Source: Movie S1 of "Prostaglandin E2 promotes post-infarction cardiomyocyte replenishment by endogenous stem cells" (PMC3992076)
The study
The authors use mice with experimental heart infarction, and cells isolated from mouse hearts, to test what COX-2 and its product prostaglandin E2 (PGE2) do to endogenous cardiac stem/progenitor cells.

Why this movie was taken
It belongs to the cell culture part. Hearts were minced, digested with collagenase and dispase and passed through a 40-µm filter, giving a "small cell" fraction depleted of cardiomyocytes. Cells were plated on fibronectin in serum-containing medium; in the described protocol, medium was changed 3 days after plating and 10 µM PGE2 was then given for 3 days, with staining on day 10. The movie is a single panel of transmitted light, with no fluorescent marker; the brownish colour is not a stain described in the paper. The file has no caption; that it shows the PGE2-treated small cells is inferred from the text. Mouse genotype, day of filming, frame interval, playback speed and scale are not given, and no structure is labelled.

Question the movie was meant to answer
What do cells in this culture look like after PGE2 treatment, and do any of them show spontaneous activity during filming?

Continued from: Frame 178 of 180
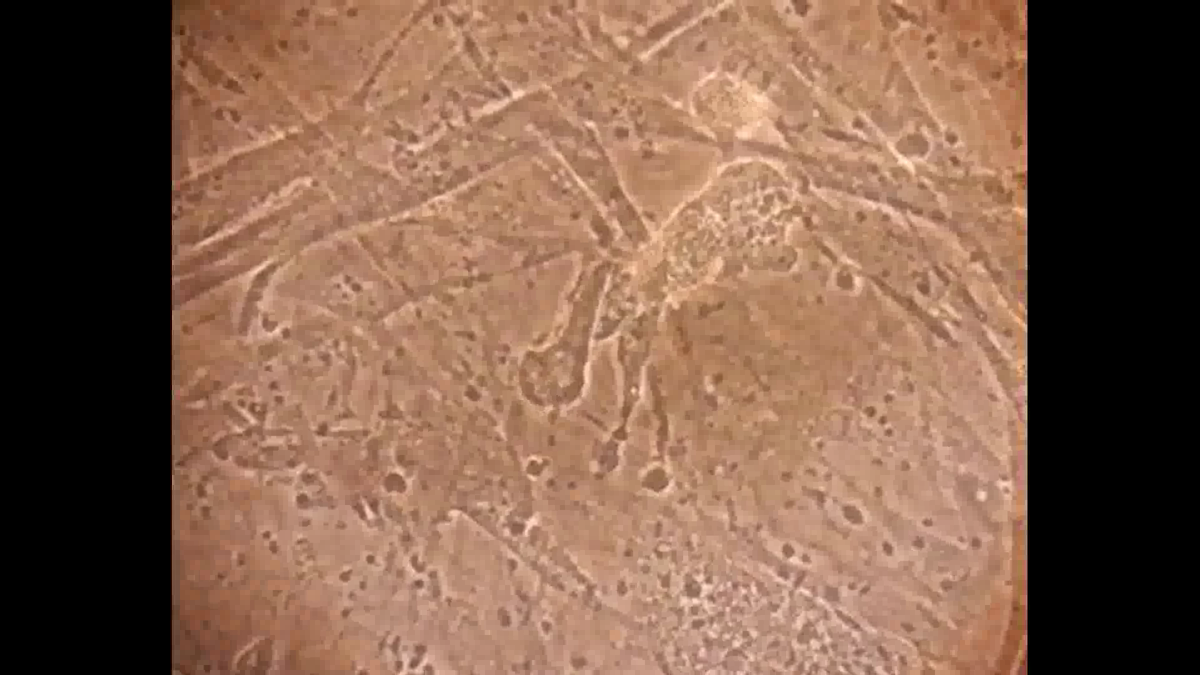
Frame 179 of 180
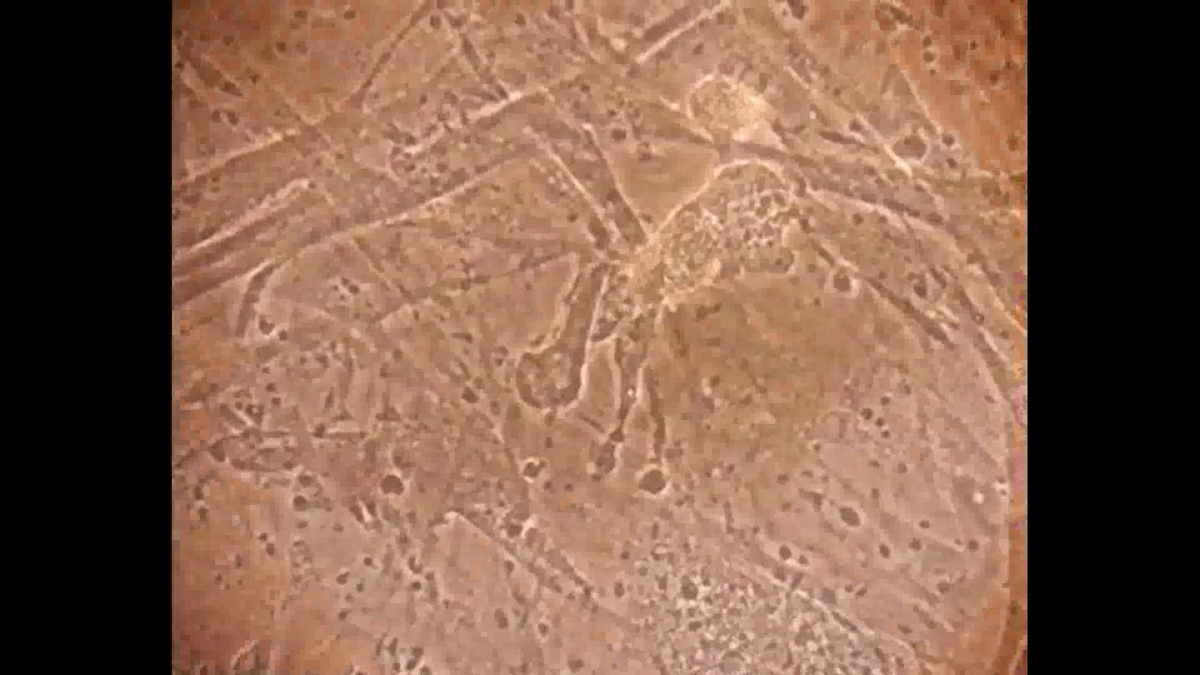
The bulb-ended cell is at rest over this last frame step, in the pause after its eleventh beat, and no other cell shortens. It moves by about the same amount as the granular body, the thinner processes, the dark bodies and the splinter-like debris, so the dish or camera has shifted and no cell has contracted. Where the flat cells look most altered, only tone and fine texture differ.

The culture thus ends with one beating cell in diastole, set in a layer whose tension is probably balanced by adhesion to fibronectin and to neighbouring cells. The last step adds no beat, but the repeated contractions before it have already shown spontaneous activity in this culture.

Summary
This culture contains small cells from mouse heart, filtered away from most cardiomyocytes and presumably treated with PGE2, which can raise cAMP through EP2 and EP4. A mixed layer has formed, with strap-like cells or bundles crossing flatter, probably stromal cells, and a granular body in the middle (frame 1). Against the granular body lies an elongated, bulb-ended cell that beats spontaneously. It contracts eleven times, starting at frames 14, 29, 53, 64, 76, 86, 101, 115, 133, 149 and 170. In each beat both ends are drawn toward the middle, shortening the cell by about 5–7% within one to three frame steps, and it then lengthens again more slowly, as expected if calcium is released quickly and pumped away gradually. The pauses vary from 10 to 24 frames, averaging about 16, so the rhythm is irregular. The beat tugs slightly on bodies and cells touching it, while the rest of the layer shows only a drift of the dish or camera and its tension is probably balanced by adhesion. Times are frame numbers because the frame interval is unknown, so the beating rate cannot be given.

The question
Yes for activity; only partly for appearance and cause. The culture is a dense, mixed layer with strap-like cells, flat cells and a granular body (frames 1, 59, 97, 179). One cell in the field, the bulb-ended one, beats repeatedly (frames 14–176), and no second contracting focus was found. Repeated quick shortening with slower relaxation supports a muscle-like, probably cardiac, phenotype, but no striations are resolved and no voltage or calcium signal is recorded. No untreated culture is shown, so the beating cannot be attributed to PGE2. Nor can a newly differentiated cell be told from a surviving myocyte or from the atypically shaped cardiomyocytes that begin beating in cardiomyocyte-depleted mouse heart cultures without an added inducer (PMC9313223, PMC5264617).

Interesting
1. The beating cell shortens from both ends toward a nearly still midpoint, and its upper end pulls away from a granular body that does not contract. I am fairly confident that it is a separate cell and not a process of that body. Membrane, nuclear and sarcomeric actinin staining after filming would test this. Its origin is open: later lineage studies report that heart Sca-1-positive cells give endothelial cells and not cardiomyocytes in the mouse heart (PMC8476504), so a lineage label would be needed in culture.

2. The pauses between beats vary about twofold. The calcium clock is the main source of such variability in isolated sinoatrial cells (PMC4062511), and it is a reasonable guess here. Calcium imaging with ryanodine or an If blocker, and with EP2/EP4 agonists and antagonists, would show what sets the pace and whether PGE2 changes it.

3. Small bodies near the bulb, granular lobes along the cell's flank and the strap-like cell at its upper end move slightly with every beat, while cells farther away do not. This is probably passive pulling through attachments. Voltage or calcium imaging of the neighbours, or dye transfer, would show whether any are electrically coupled as well.

